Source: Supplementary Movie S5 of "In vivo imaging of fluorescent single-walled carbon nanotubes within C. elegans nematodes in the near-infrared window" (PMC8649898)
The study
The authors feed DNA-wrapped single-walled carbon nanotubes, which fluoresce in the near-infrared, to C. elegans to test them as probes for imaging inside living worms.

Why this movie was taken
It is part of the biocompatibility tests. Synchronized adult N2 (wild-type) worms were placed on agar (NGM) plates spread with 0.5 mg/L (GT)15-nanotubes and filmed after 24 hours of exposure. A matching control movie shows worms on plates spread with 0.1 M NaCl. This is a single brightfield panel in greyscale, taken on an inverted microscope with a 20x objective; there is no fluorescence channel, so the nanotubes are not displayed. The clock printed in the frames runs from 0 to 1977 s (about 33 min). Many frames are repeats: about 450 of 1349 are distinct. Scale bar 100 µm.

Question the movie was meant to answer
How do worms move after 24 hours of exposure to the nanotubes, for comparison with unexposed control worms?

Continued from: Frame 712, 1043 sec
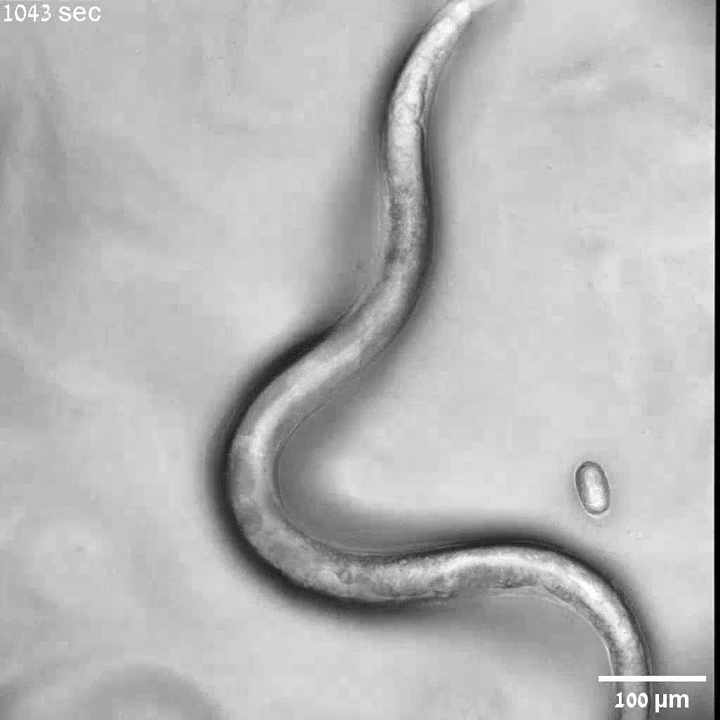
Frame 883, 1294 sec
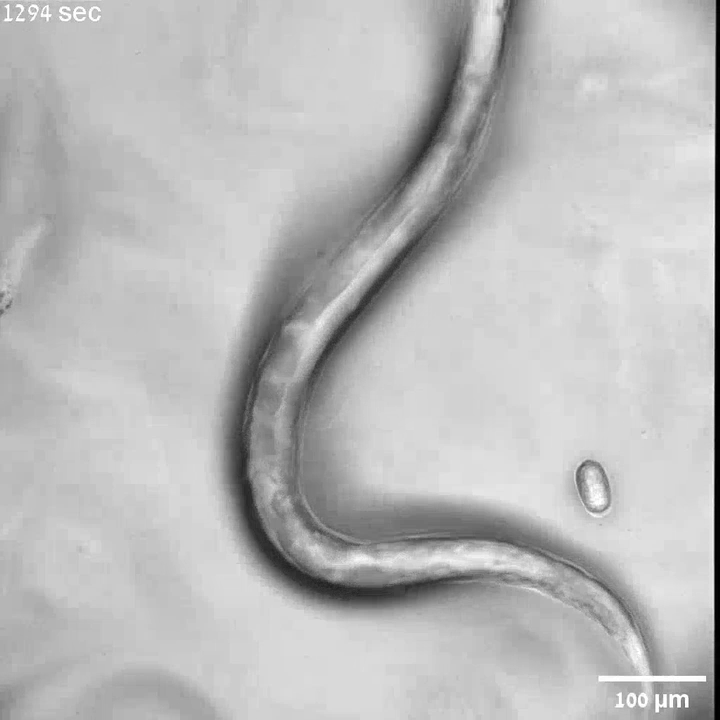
The worm now shuttles back and forth with almost no net progress: slow forward runs and long halts alternate with short, fast reversals. Measured against the egg, the oocyte row creeps forward roughly 100 µm by 1127 s, at 2–5 µm/s. Most of the next retreat comes in a burst at about 1153–1165 s, at 7–9 µm/s. The worm then stands almost still for some 30 s, regains about 120 µm by 1255 s, and halts again at about 1263–1278 s. It then pulls back about 150 µm by 1294 s, at 10–12 µm/s. The tail retraces its track each time, so control probably passes repeatedly between the AVB/B-type forward and AVA/A-type reverse circuits, with spells when neither drives the body strongly.

The head sweeps into a turn by 1087 s, but the trunk does not keep that path. The anterior body straightens and redirects, and the main bend shifts inward by about 20 µm, so low-slip tracking holds less well here.

In other work, slow forward and backward movement marks "dwelling", a serotonin-promoted state usually seen on food (PMC8660023). Dwelling could explain the pattern without muscle damage, and fast reversals also argue against a simple muscle limit. This movie cannot separate dwelling from a nanotube effect.

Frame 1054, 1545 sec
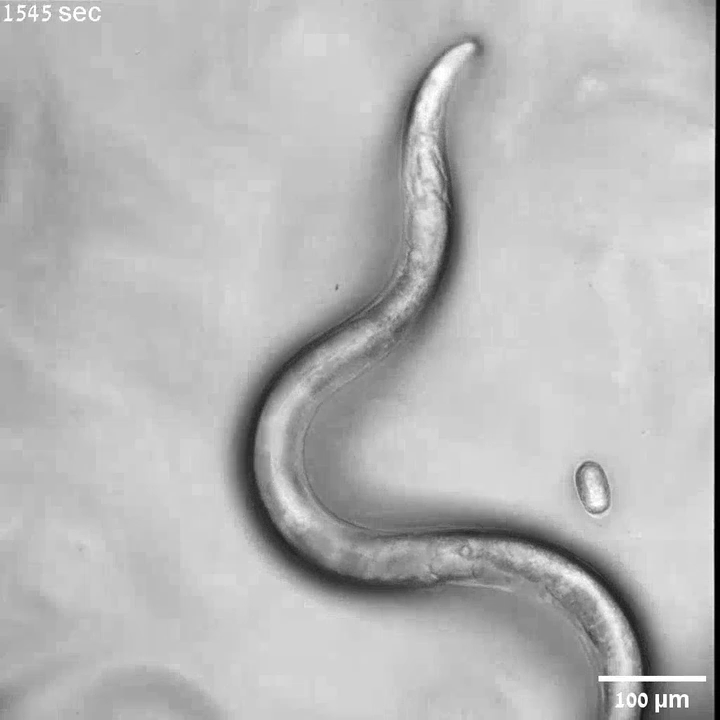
The worm stays in its back-and-forth pattern but now drifts backward, because its reversals outreach its forward runs. The retreat comes in quick bursts between near-halts. One burst ends by about 1300 s, a second at 1329–1342 s brings the terminal bulb and then the head into view, and each reaches about 8–12 µm/s. A forward run at 2–4 µm/s then carries the head out of the field by about 1400 s, and the worm stands nearly still until about 1428 s. Two more bursts, at 1431–1448 s and 1470–1480 s, and slower slipping take it back well beyond its 1461 s position by 1501 s. By 1545 s the vesicle behind the oocyte row has advanced about 160–170 µm, near 4 µm/s.

At 1501 s the head curls into the same curvature as the main bend, mostly because the anterior body has slid back into it, perhaps with active head bending. The fresh forward run then lays down a new opposite bend, while the main bend stays nearly fixed on the agar. Forward drive therefore still restarts and recruits both muscle sides, probably as command activity returns from AVA to AVB. The persistence fits the dwelling suggestion, but a nanotube effect remains possible.

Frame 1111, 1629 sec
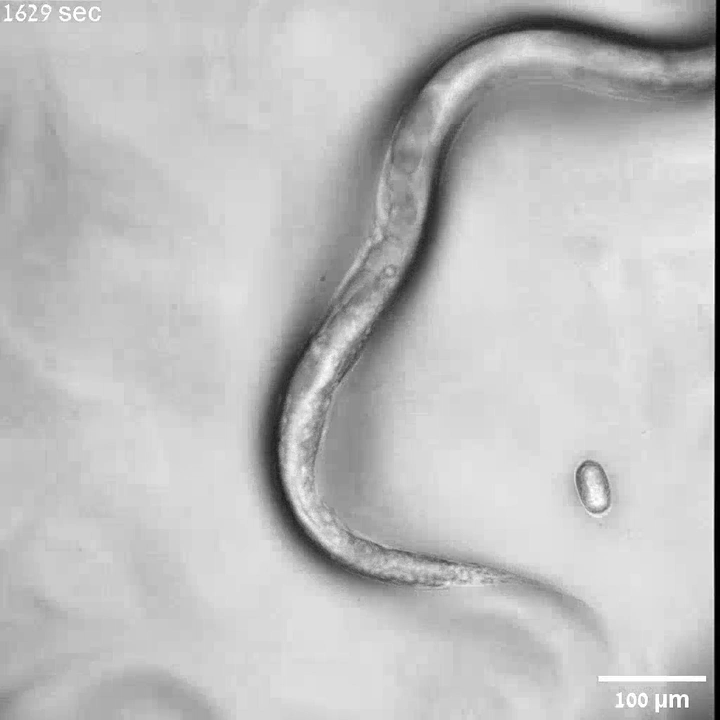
The worm breaks out of its back-and-forth pattern into its longest forward run for several minutes. Forward drive, probably AVB acting through B-type motor neurons, now holds without visible reversal. The vesicle behind the oocyte row advances at every step, covering about 420 µm in 84 s: near 5 µm/s, varying between roughly 3 and 7. Such persistence weakens steady dwelling as the whole explanation, yet the run is still far slower than typical wild-type crawling.

The head deepens one turn until 1589 s, then straightens as it leaves the field by about 1602 s. The trunk behind it keeps that turn as a new bend on the agar and begins a slight counter-bend by 1629 s. Head bends thus still last about 40 s each, so the rhythm stays slow even when direction is stable.

As the thinner posterior passes, the older bend shifts inward by about 20 µm, so the tail cuts its corner and leaves the old groove exposed. Coordination remains intact; the cause of the slowness remains open.

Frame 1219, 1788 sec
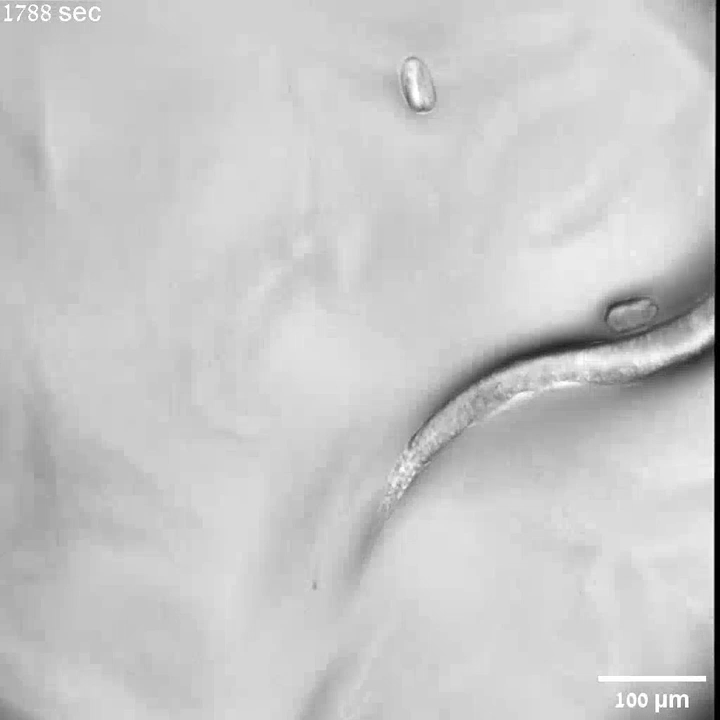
The worm lays an egg during a forward run that a short reversal later interrupts. The body wall at mid-body is bare at 1696 s; by 1700 s an oval about 50 µm long stands out from it at an angle, and by 1705 s it lies flat against the worm, with the view unmoved throughout. Expulsion therefore falls within a single interval of about 4 s, and the spot marks the vulva, close to half-way along the body. In other work, serotonergic HSN neurons start the active egg-laying state, and cholinergic VC neurons slow locomotion as the egg is released (PMC5142809). That circuit probably acts here, and this worm may have laid the earlier eggs too. The egg farther from the worm at 1788 s is another one, brought in by a shift of view.

The boxy row lies just ahead of this spot, so some compartments may be eggs already in the uterus rather than oocytes.

The granular tail advances at about 4–5 µm/s until 1709 s, slips back roughly 30 µm by 1735 s, mostly in a quick pull at about 1721–1730 s, then resumes at about 3–4 µm/s. It leaves the old loop as an empty groove. Egg laying shows that the reproductive neuromuscular circuit still works after the presumed exposure, although crawling stays slow.

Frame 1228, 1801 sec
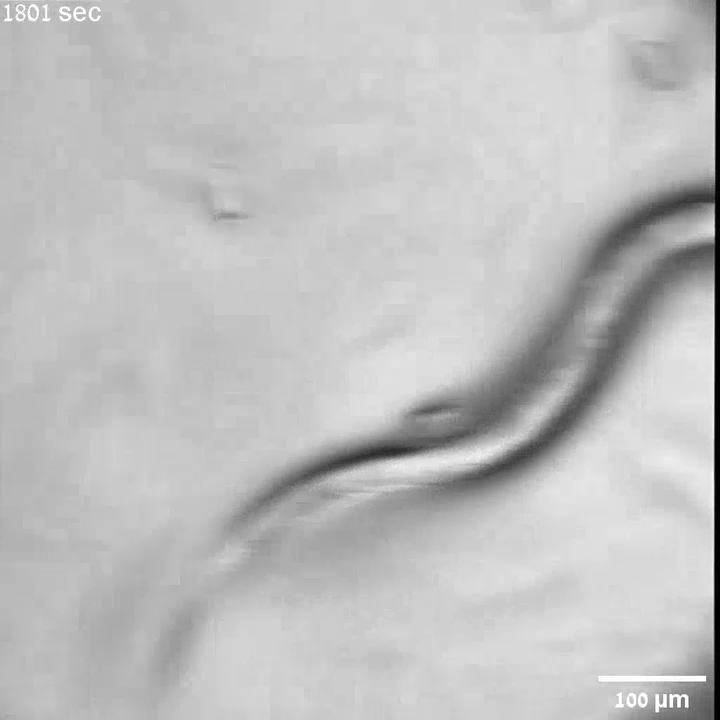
The worm is still creeping forward, now at only about 2 µm/s. Measured against the egg beside its trunk, the granular tail tissue advances about 20 µm by 1797 s. Defocus at 1801 s hides any further step, and the large displacement across the field is the view moving. The tail keeps following the trunk's curve and leaves the empty groove behind it, so the posterior still tracks with little slip. Forward drive, probably through B-type motor neurons, therefore persists but has weakened again from 3–3.5 µm/s. No reversal is visible.

The shifted view reveals more of the anterior trunk, which swings into a bend opposite to the one at the egg. That bend formed out of sight, but the smooth S shape shows that dorsal and ventral muscle still alternate dominance along the body. The two known eggs keep their positions relative to each other, and an oval farther ahead may be a third.

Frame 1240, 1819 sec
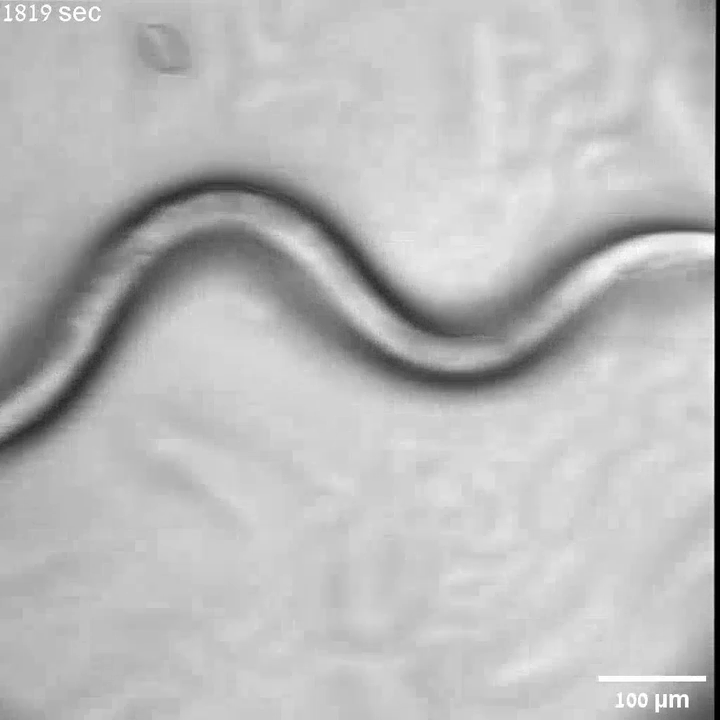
The worm keeps crawling forward, with its speed recovering to about 3–4 µm/s. Measured against the oval ahead, granular tissue in the trunk climbs about 50–60 µm toward the next bend by 1815 s, with no reversal visible. The bends stay fixed on the agar as tissue passes through them, so B-type motor neurons are probably still handing each bend rearward with little slip.

Following the trunk toward the head reveals three smoothly alternating bends. Crest-to-crest distance is about 430–445 µm in a straight line, or about 530 µm along the body. The whole worm, seen earlier, is about 1.2 mm long, so it would carry a little over two waves if this spacing held. In other work, worms 0.9 mm long had a wavelength of about 0.65 mm (PMC2430527), so these waves are shorter and more tightly packed than that. The alternation of dorsal and ventral bends is intact, while spacing is short and the wave cycles slowly. High drag from the agar can shorten waves, so this need not mean a faulty pattern. The most anterior bend formed out of view, and the head remains hidden.

Sharper focus shows the oval has a smooth outline and is about 50 µm long, supporting a third egg, parent unknown.

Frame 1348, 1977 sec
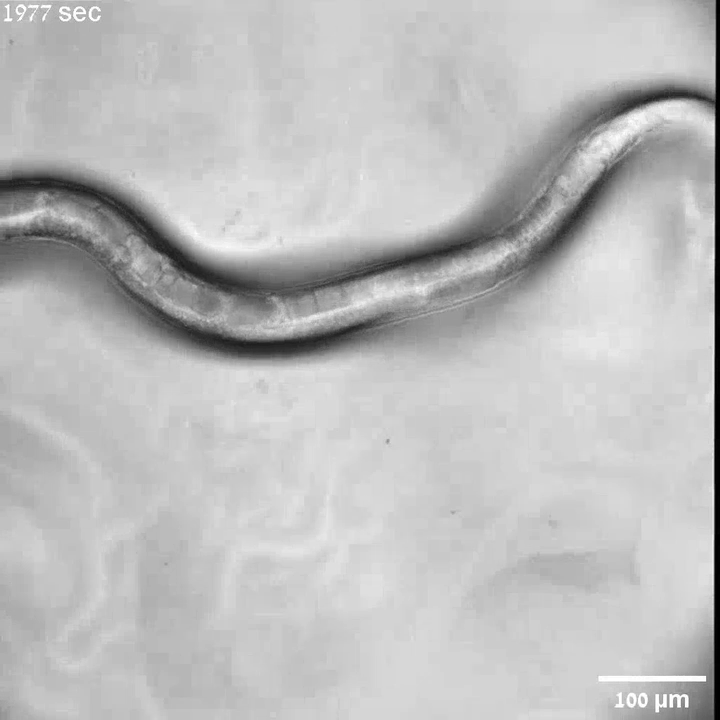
The worm redirects its course: it stalls, swings its head across, and creeps off along a new bend. Against fixed marks in the agar, it advances slowly until 1872 s and then all but stops for about 30 s. By 1898 s the head has hooked to the opposite side. The neck shifts back by up to about 35 µm, but the rear trunk in view stays in place within a few µm. This looks like a local re-bending by SMD-type head steering while the trunk wave is paused, rather than a whole-body reversal. The terminal bulb, again about 150 µm behind the tip, confirms which end is the head.

Forward creeping then resumes at about 1–3 µm/s. The head holds its turn for some 50 s before bending the other way by 1977 s. The previous anterior bend flattens rather than passing rearward, and crest spacing stretches from about 440 to about 590 µm, so the wave is longer and shallower than it was.

The boxy compartments remain in an orderly row. Neuromuscular control is clearly retained, but slow, intermittent drive persists to the end. An unexposed worm on the same clock is also slow, though less so, so one movie of each cannot show whether nanotubes contribute.

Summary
The worm crawls by alternating dorsal and ventral muscle contraction, with head bends handed rearward, probably by proprioceptive coupling among B-type motor neurons. It advances at about 2–4 µm/s until roughly 242 s, nearly stops, then reverses from about 280 s, probably as AVA-type command drive recruits A-type motor neurons. The retreat comes in bursts of about 8–16 µm/s with pauses between, and reaches about 15–20 µm/s at 568–590 s. The head swings while the trunk nearly stalls (590–612 s), and a brief further retreat ends in an omega-like turn (639–669 s).

The tail's exit by 766 s supports the head-to-tail axis. The worm then shuttles with little net progress from about 1043 to 1501 s, alternating slow forward runs, halts of up to 30 s and reversals at about 7–12 µm/s. A longer forward run near 5 µm/s follows (1545–1629 s). It lays an egg at mid-body between 1696 and 1700 s. A final stall with a head swing near 1872–1902 s leads to creeping at 1–3 µm/s. Bends mostly stay fixed on the agar, so slip is small.

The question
This movie answers the question partly. After the stated 24 hours of exposure, the followed worm crawls forward, reverses, steers, makes a deep turn and lays an egg, with coordinated bends. The frames at 551–669 s show reversal and turning, 766–823 s show the tail following the bend path, and 1545–1629 s show sustained forward crawling.

By the printed clock, forward crawling is mostly 1–7 µm/s, against about 500 µm/s reported for crawling on plates (PMC2430527). The matching control movie, with the same clock, is slow too. Tissue in the unexposed worm moves at a median of about 6 µm/s against about 3 µm/s here, and its deep turn also takes some 30 s. The exposed worm is therefore slower than this one control, but most of the gap from typical crawling is shared. Plate conditions, filming or the scale of the clock could produce that shared slowness; the clock cannot be checked from the images. The twofold difference rests on essentially one worm per movie, the control was harder to track, and treatment and uptake cannot be checked, so it cannot be assigned to nanotubes.

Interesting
First, rhythm and bending seem to separate. Bends alternate smoothly, yet a body bend often lasts about 40 s, and crest spacing varies from about 440 to 590 µm in a body about 1.2 mm long. Moderately confident of the separation, unsure of the absolute timing. Weak rhythmic drive could explain it better than failed dorsoventral alternation. Whole-body tracking with an independent clock, calcium imaging of B-type neurons and muscle, and optogenetic activation of AVB in exposed and control worms would test this.

Second, speed depends on direction and state. Reversals and the omega-like turn reach roughly 10–20 µm/s, several times the usual forward creep, so muscle has reserve. Confident about the speed change, unsure of its cause. Dwelling is one candidate; comparing worms on and off food, and serotonin-deficient *tph-1* mutants, would help separate it from nanotube effects.

Third, an egg emerges within about 4 s during slow forward crawling, and the row of oocytes or young eggs just ahead of the vulva looks orderly. Vulval muscle and its circuit therefore still work. HSN calcium recording, and brood and hatching counts against controls, would test reproductive function.

